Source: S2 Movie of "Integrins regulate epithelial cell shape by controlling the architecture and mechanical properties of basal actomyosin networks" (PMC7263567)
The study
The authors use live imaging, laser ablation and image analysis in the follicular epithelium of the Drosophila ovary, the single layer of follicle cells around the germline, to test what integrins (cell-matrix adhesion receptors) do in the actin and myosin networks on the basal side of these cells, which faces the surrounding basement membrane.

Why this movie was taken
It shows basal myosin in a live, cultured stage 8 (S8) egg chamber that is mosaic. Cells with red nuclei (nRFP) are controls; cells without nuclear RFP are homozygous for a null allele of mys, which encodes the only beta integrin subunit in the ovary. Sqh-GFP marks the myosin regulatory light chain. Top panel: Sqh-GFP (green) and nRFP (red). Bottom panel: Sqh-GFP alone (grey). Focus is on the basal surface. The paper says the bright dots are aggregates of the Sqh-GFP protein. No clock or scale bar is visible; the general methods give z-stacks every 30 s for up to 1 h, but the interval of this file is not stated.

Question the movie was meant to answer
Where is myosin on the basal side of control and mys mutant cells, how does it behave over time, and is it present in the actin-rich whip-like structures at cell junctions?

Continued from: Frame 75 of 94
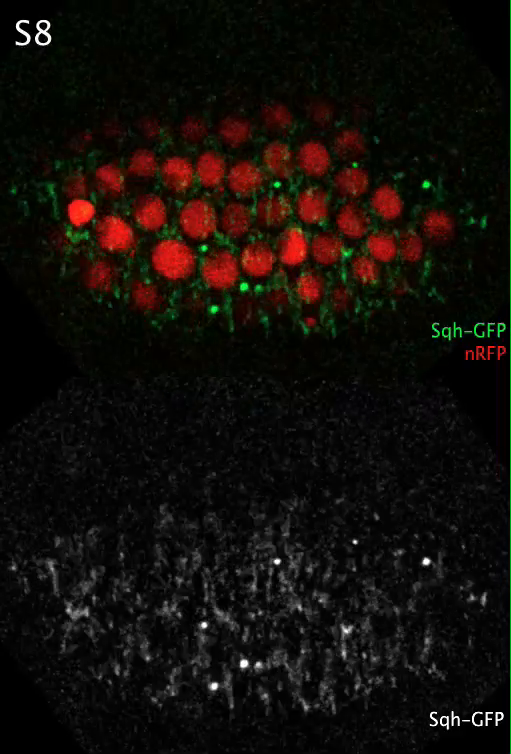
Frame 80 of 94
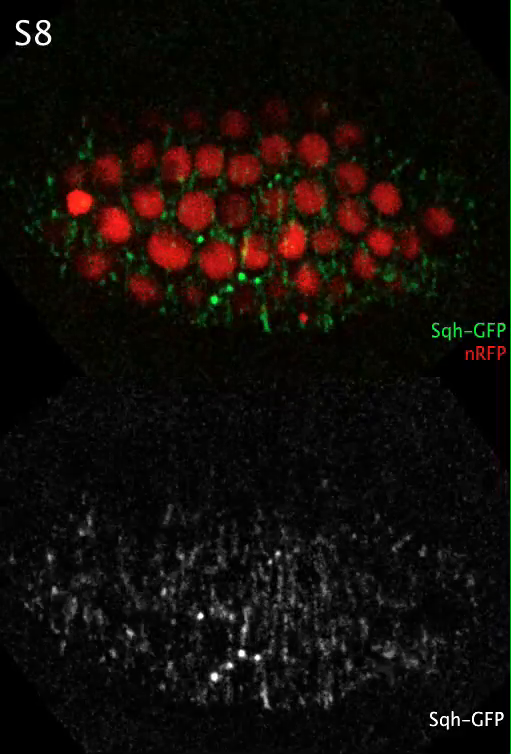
Central control cells load myosin into an unusually ordered set of parallel cross-axis lines. The array over and beside one central nucleus stays recognisable for several frames, and by the current frame longer, beaded lines extend across neighbouring cells, as expected if myosin reloads persistent basal actin bundles. A thick rod also appears within one frame along the edge of a nearby control nucleus. A central aggregate dims as the lines sharpen, so a more basal focus may contribute, but the sudden rod looks like local recruitment. Elsewhere, the branched cluster nearer the presumed mutant patch disperses quickly, while the one beside the brightest nucleus breaks into arcs and then pieces.

In the part of the patch still in view, short branches gather around the compact dot. A frame later the dot is gone, probably out of focus, while a few of the branches remain; these then break up. Only sparse fragments follow, including a short oblique strand, with no comparable parallel array or identifiable whip. The patch continues to move toward the leading margin, so this small, curved remnant is a poor match for the flat centre where the controls line up best.

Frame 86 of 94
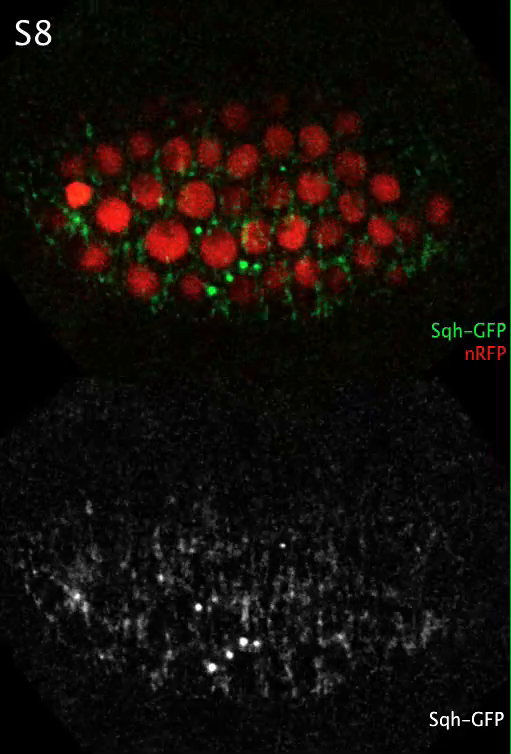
Central control cells hold myosin on their ordered cross-axis lines for several frames, then lose the order. The long, beaded lines stay recognisable at first, but by the current frame they are shorter and clumpier. The thick rod along one control nucleus also lasts several frames before weakening to a diffuse streak, so this bout outlives many earlier ones. Myosin is probably leaving bundles at different rates, although a dimmed central aggregate has reappeared, so focus may contribute. At the trailing margin, a strand is lost and a broad clump gathers nearby, then breaks up within a frame or two. Near the brightest nucleus, scattered pieces become a branched cluster with oblique arms meeting at a bright spot, again showing that controls form such shapes.

At the pole shared with the presumed mutant patch, a thin, curved strand and then a branched cluster form by the current frame. They lie on the trailing side of the control nuclei that border the patch, so they probably belong to control cells arriving with the drift. In the patch itself, now mostly past the leading shoulder, a short oblique strand joins a small cluster and breaks into faint dots. So little of the patch remains in focus that the absence of parallel lines there says little.

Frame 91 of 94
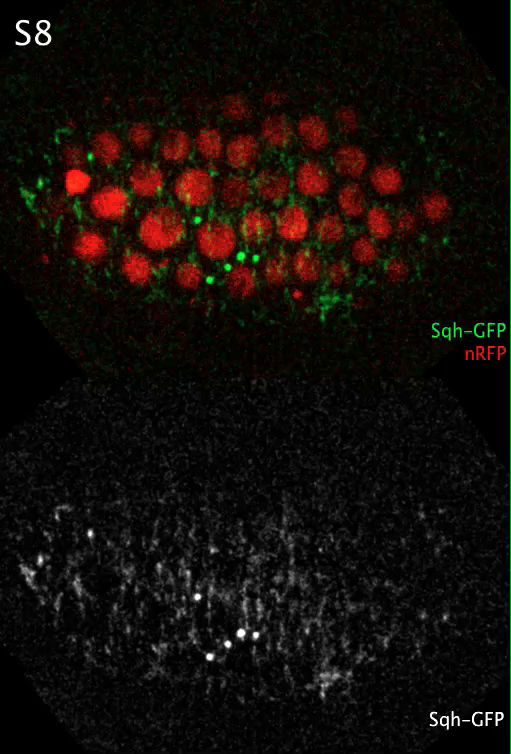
Control cells reload myosin onto the same bundle sites while bouts end nearby. Along the central control nucleus, the weakened streak sharpens back into a thick rod, gives way to two parallel cross-axis lines over the nucleus, and fades by the current frame. Repeated loading at one site fits a persistent basal actin bundle, though actin remains unlabelled. A short strand also links to a neighbouring aggregate for about one frame, while the aggregate persists. At the opposite pole from the presumed mutant patch, the branched cluster breaks up as a new hooked one grows beyond the brightest nucleus. Another clump condenses from streaks at the trailing margin. Neither lies beside a visible nucleus, so their genotype is uncertain.

The branched cluster on the trailing side of the control nuclei at the patch's pole briefly becomes an arch, then disperses; its position makes it probably control myosin. The remnant of the patch, ahead of those nuclei at the leading shoulder, shows only short clumps that scatter to sparse dots, with no identifiable whip. The current frame is noisier, so some faint strands may be missed. The shared drift continues.

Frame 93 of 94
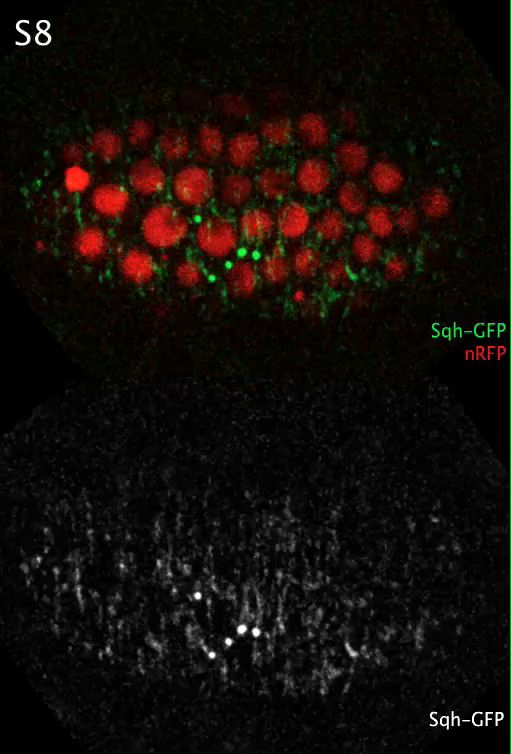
Control cells again sharpen myosin into fine, parallel cross-axis streaks, most clearly over a central control nucleus beside the aggregates. Those aggregates stay bright, so a large focus change is unlikely, and the streaks fit another bout of loading onto persistent basal actin bundles. At the pole with the brightest nucleus, the hooked cluster disperses within a frame while a cross-axis strand forms next to that nucleus. The trailing-margin clump also breaks up quickly; a thin, bent line beyond the nuclei lasts about one frame, and a short oblique strand brightens between control nuclei near the patch's pole, possibly at a cell edge.

In the remnant of the presumed mutant patch at the leading shoulder, a short oblique strand appears and largely fragments a frame later. Across the movie, myosin there assembles repeatedly, apparently without beta integrin. Its strands favoured the cross-axis direction about as much as those at the opposite, control pole until about frame 30, and about half as much from then to frame 60. That allows a role for integrin in ordering basal myosin but does not establish one, because one patch on a curved pole is compared and its focus changes. Without an actin marker, I still cannot say whether myosin enters whips.

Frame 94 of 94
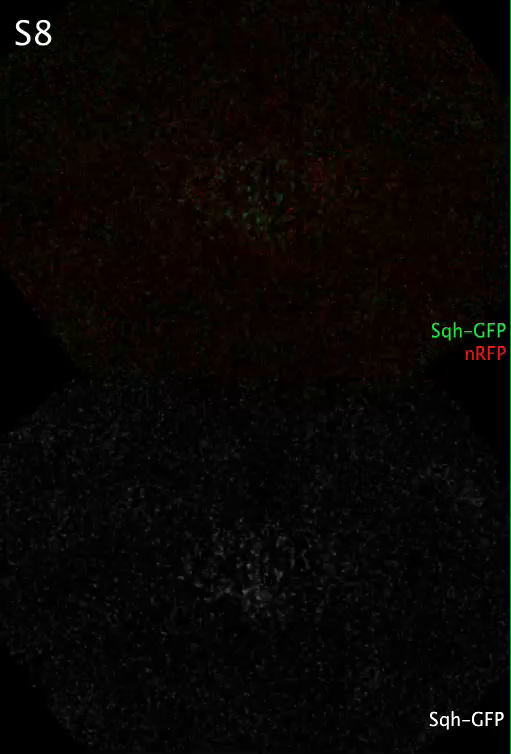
The follicle cells have almost certainly not lost their myosin. Between these two frames the nRFP nuclei, the long-lived Sqh-GFP aggregates and nearly all the basal strands vanish together, and no cell could clear nuclear protein and myosin that abruptly across the whole layer. The imaged plane has probably slipped outward, to graze the most basal part of the curved epithelium or its basement membrane.

What remains fits this: faint, granular Sqh-GFP persists only over central control cells, where the chamber bulges furthest, with no nuclei beneath it. That supports a basal position for at least some of the central myosin, although a failed exposure or file error cannot be excluded.

This frame therefore adds nothing about myosin dynamics or the presumed mutant patch, and myosin in whips remains unresolved. It does sharpen one caveat: if only the centre is grazed by a basal plane, then near the poles the same plane cuts deeper, through nuclei. Control nuclei flanking the patch were indeed as free of overlying streaks as the patch's own dark areas, so part of the apparent disorder there could reflect depth.

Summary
Follicle cells load non-muscle myosin II onto their basal side in brief, local bouts. No clock is shown, so times are frame numbers; at an assumed 30 s per frame, the movie would last about 47 min. In control cells, streaks and rods repeatedly form, fragment and return across the egg chamber's long axis (around 5, 13, 47, 80 and 91). The signal over one nucleus typically changes within two or three frames and is only weakly linked to its neighbours. This probably reflects myosin exchanging on persistent actin bundles. Cell-edge arcs and rings appear too and last longer (22-27).

In the nRFP-negative polar patch, presumably lacking beta integrin, myosin forms clumps, curved strands and nets. Single strands last a frame or two, but the net keeps forming around the same dark, nucleus-sized areas, which travel with the sheet (37-47); it probably marks the periphery of mutant cells. The layer drifts steadily across the long axis and carries the patch toward the leading margin. Much of it is near or past that shoulder by frame 75, so its later sparseness is largely a matter of position. Central Sqh-GFP halves by about frame 17 while nRFP does not fall, probably from bleaching or focus, then stays roughly level. Frame 94 loses nearly everything, probably through a focus or acquisition failure.

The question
The movie answers partly. Control myosin lies in fine, dynamic cross-axis streaks over and between nuclei, with some signal at cell edges (1, 22, 47, 80). Presumed mutant cells still assemble and disperse myosin, mostly around the cell periphery (42, 47, 56), so integrin is not essential for assembly. Whether it orders myosin is uncertain. The patch's strands were about as aligned as those at the opposite control pole until about frame 30, and about half as aligned in frames 31-60. It is one patch on a curved pole, control nuclei beside it also lack overlying streaks, and controls form branched clusters too. The whip question is not answered: I see no persistent whip-shaped Sqh-GFP at junctions, but without an actin marker, neither presence nor absence can be established.

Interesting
1. Nuclei move together by about three nuclear widths between frames 22 and 75, and about five over the movie, at a nearly constant pace. Rotation is the likeliest cause: all control chambers of stages 5 to 8 rotated in other work (PMC5507772), and the stage 7 chamber that the authors call rotating (S1) moves similarly per frame. Rolling is not excluded. Label the basement membrane and test whether cells move relative to it.

2. Control cells appear to reload myosin at the same sites, notably beside a central nucleus, where one rod peaks around frame 82 and again around 88. Durable actin bundles, or local Rho activation, could mark these sites. I am moderately sure of the recurrence, less of its cause. Image Sqh with an actin marker and a Rho sensor, tracking single cells.

3. One control nucleus is exceptionally bright in nRFP (22, 47, 75), at least one and a half times the typical level, and clusters often form near it. It may carry two nRFP copies, as twin-spot cells in a mosaic do, or be condensed in a dying cell; its link to myosin is speculative. I am sure of its brightness only. Test with a caspase reporter, DNA stain and z-stacks, comparing many such nuclei.

